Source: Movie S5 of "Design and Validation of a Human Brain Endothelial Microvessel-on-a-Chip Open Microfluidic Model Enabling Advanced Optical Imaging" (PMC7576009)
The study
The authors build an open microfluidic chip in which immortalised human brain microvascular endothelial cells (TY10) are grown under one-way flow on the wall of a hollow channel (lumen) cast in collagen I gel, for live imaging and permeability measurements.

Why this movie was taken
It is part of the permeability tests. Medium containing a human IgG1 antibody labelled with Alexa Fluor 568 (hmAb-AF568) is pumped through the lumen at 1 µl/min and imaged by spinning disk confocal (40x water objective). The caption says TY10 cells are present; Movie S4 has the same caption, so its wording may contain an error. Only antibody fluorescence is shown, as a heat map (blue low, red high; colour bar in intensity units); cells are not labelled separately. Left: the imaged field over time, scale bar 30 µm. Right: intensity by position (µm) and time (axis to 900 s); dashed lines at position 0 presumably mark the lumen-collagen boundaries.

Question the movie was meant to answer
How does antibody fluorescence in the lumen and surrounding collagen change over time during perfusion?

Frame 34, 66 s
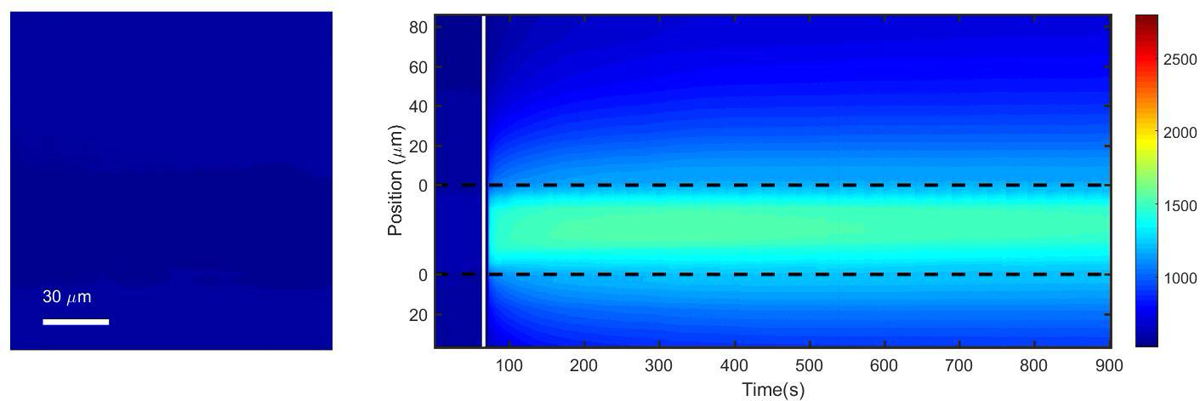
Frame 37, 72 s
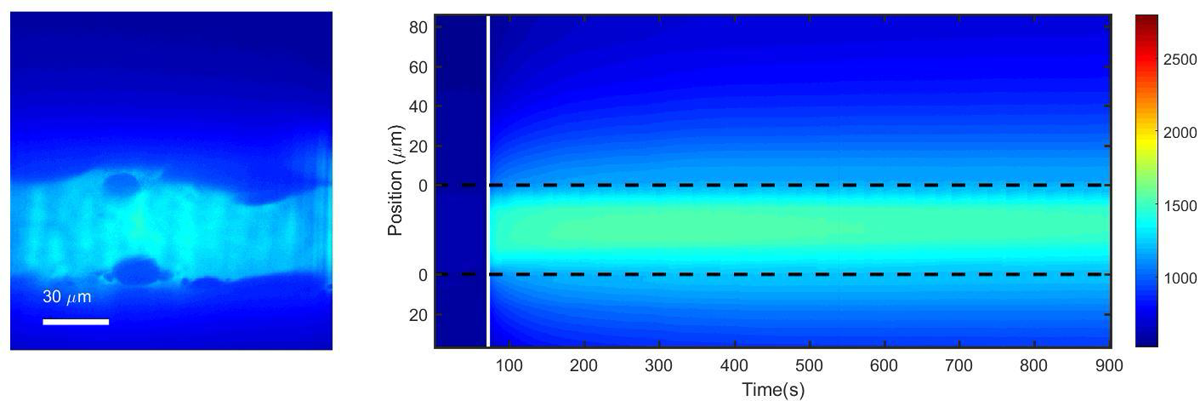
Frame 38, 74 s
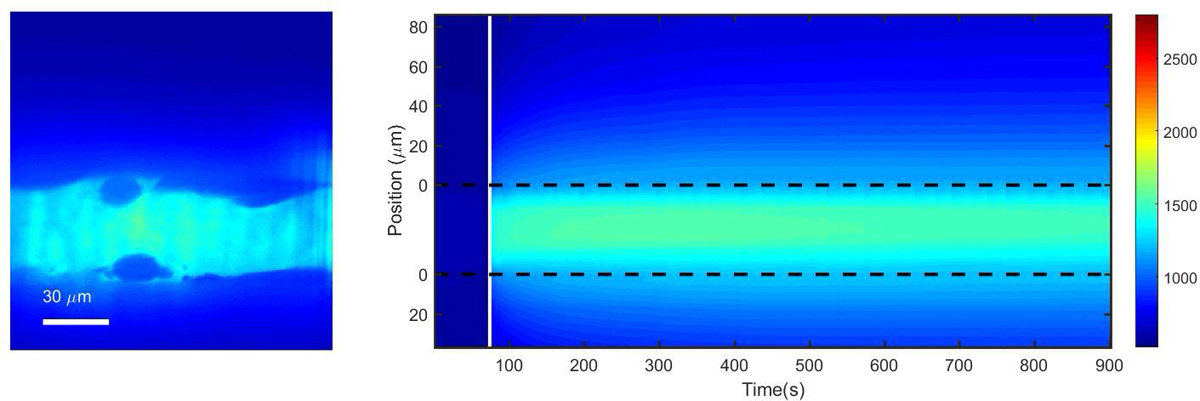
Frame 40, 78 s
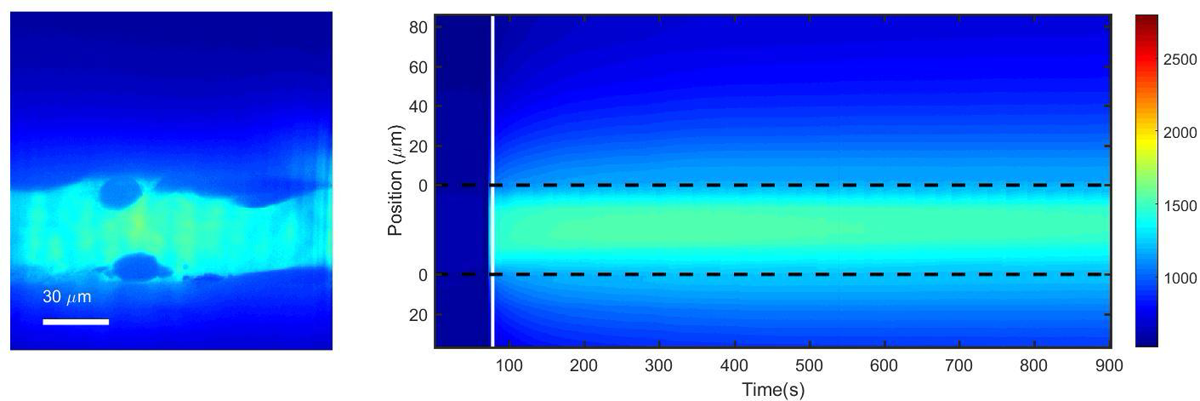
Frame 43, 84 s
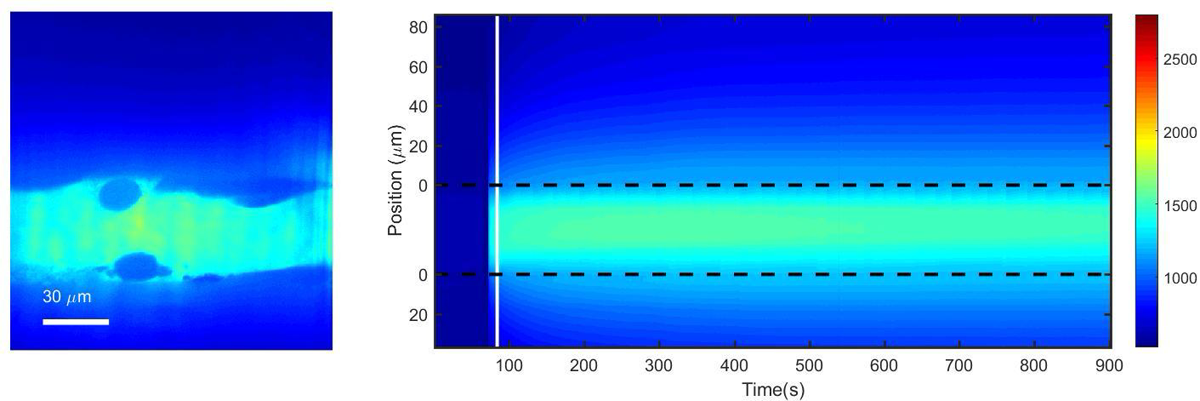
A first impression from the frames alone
One cell-like body loses IgG exclusion in two steps: its surroundings by antibody arrival, its oval core about 25 s later. Seen: before the dark interval this site was part of a dim bulge. At 72 s antibody already surrounds a sharply bounded dim oval, including on its gel side. The oval stays dim through about 90 s, when fine granules appear at its rim. It then fills diffusely from about 94 s and levels off near lumen brightness by 116 s, leaving a faint outline. The opposite oval stays dim, so focus or general blur is unlikely. Established: intact plasma membranes exclude IgG, and nuclear pores largely exclude a 150 kDa protein. Inference: the plasma membrane may already have been open at arrival, with the nuclear envelope failing later. The unlabelled antibody-excluding volume would then act as a seconds-scale reporter of two separate barriers. Alternatives are a whole rounded cell failing once, or a cell partly lifted off the gel.

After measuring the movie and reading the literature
Vessel-wall body suddenly fills with antibody
In one movie, one of three measured cell-like bodies on the wall of an artificial vessel abruptly let in a large antibody over roughly fifteen seconds, about half a minute after the channel briefly went dark; a damaged cell's outer membrane giving way is the simplest explanation, but no cell, nuclear or membrane label was present to prove it.

Cells in this perfused vessel appear as dark shapes because they exclude a 150 kDa antibody. One of three measured wall bodies stops doing so. Relative to the lumen, the upper oval goes from 0.55-0.58 at 74-90 s to 0.87 by about 114 s, midpoint 101.3 s. Its whole section half-fills within about two seconds, so entry is limited by a boundary rather than by spread inside. The lower oval and a neighbour stay dim to the end. Defocus is unlikely: edges were sharp from about 84 s and the body hardly moved during filling, though there is no z-stack.

What cannot be tested comes first in judging the mechanism: there is no nuclear dye, membrane dye or transmitted light. The claimed first step is only a state, not an event. Antibody surrounds the oval, including a gel-side wedge, from the first bright frames, and that recess was dim earlier. Lost cytoplasm, and a lifted cell with antibody beneath it, would look alike, and pre-arrival frames carry few display levels.

Is it a nucleus or a cell? It measures about 21 x 17 µm. The paper's DAPI image shows nuclei of similar length. Thickness normal to the wall, and the behaviour of the opposite body, which is dark into its wings and rounds up, favour a whole cell. Against simple swelling, the oval's width and thresholded area fell before filling. It was also slightly brighter than the other bodies and rising faster beforehand, which may be glare or slow leak. A single membrane failure in a damaged, rounding cell is the best reading (about 55%); late nuclear-envelope failure remains possible (about 25%).

A possible cause appears at 66-70 s: a band wider than the lumen goes darker than the gel and cell outlines vanish, then antibody arrives within one frame. I infer a gas bubble; a plug of dark medium is not excluded. Only one of three bodies along that channel filled, so the link rests on timing. S4 has slow arrival and no filling, but shows few cells.

The passages read and Figs 2-5, including Fig 4 of this experiment, do not mention the event. Bubble injury to endothelium and ballooning followed by rupture are known. What is left as new is one timed IgG entry into one body. It suggests that this permeability run may include an injured cell; it does not establish a two-barrier reporter.

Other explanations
(a) Two barriers, plasma membrane open by arrival and nuclear envelope failing later: about 25%. For: antibody on the gel side of a sharply bounded oval from the first bright frames; a dim recess lost there; TY10 nuclei about 17-25 µm long en face in Fig 2D'; faint structure inside after filling. Against: about 17 µm thickness normal to the wall would need a swollen nucleus; S4 wall cells are thin spindles; step one never seen; 0 other bodies show the sequence.

(b) A bleb or balloon on an already lysed cell bursts: about 12%; indistinguishable here.

(c) Movement out of the optical plane: about 7%. Against: edges stay sharp from 84 s, the residual outline stays in place, filling is uniform, the lower oval is unchanged. For: the oval had been moving lumenward until about 94 s and no z-stack exists.

(d) Decoding, compression or display artefact: about 1%. Against: many consecutive frames, one object only, constant colour scale.

For the dark frames: a non-fluorescent medium plug or a valve/illumination change. A whole-field illumination fault should dim the gel too; only the band across the lumen darkened. A medium plug is not excluded.

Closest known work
NEAREST for the suspected insult, PMC3473031 (opened, passages): 50-150 µm air bubbles touching HUVEC raise calcium and depolarise mitochondria beginning 1-2 min later; it cites bubble-induced endothelial death. Same: possible insult, endothelial cells. Differs: no antibody exclusion, no rupture timing in the passages read.
NEAREST for the event, PMC10987646 (opened, passages): ballooning then membrane rupture in ferroptosis, with DRAQ7/PI entry and 3 kDa dextran release over hours. Differs: chemical stimulus, small probes.
PMC10657445 (opened, passages): swelling activates NINJ1 and membrane permeabilisation. Differs: drugs or hypotonic shock.
PMC5766267 (opened, passages): optothermal bubbles rupture single adherent cells, neighbours spared, calcein loss. Differs: sub-second, directed.
PMC8720079 (opened, passages): size-dependent dextran influx in secondary necrosis by flow cytometry.
PMC3056081 (bubble-induced endothelial death): tried, not available.
PMC8928808, PMC13366362, PMC9617480 (nuclear rupture): search results only.
LEFT AS NEW: one timed, spatially resolved IgG entry into one wall body on a vessel chip. The ordered two-barrier readout was not found in a limited title/abstract search, and is not demonstrated here.

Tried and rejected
Defocus and drift as the cause of filling, illumination or bleaching (lumen and lower oval steady) and decoding error were judged unlikely. A filling front or entry point was sought and not resolved. The lower body's right wing rises from about 0.54 to 0.8 by 158 s with its core near 0.5; this looked like a second two-step case, but the images show the wing retracting as the body rounds, so it is not counted, although partial filling of the wing cannot be excluded. A second S5 search hit (269 px near the lower wall, start frame 250) lies at the wall edge and was not pursued. The first tracking script crashed and was rerun.

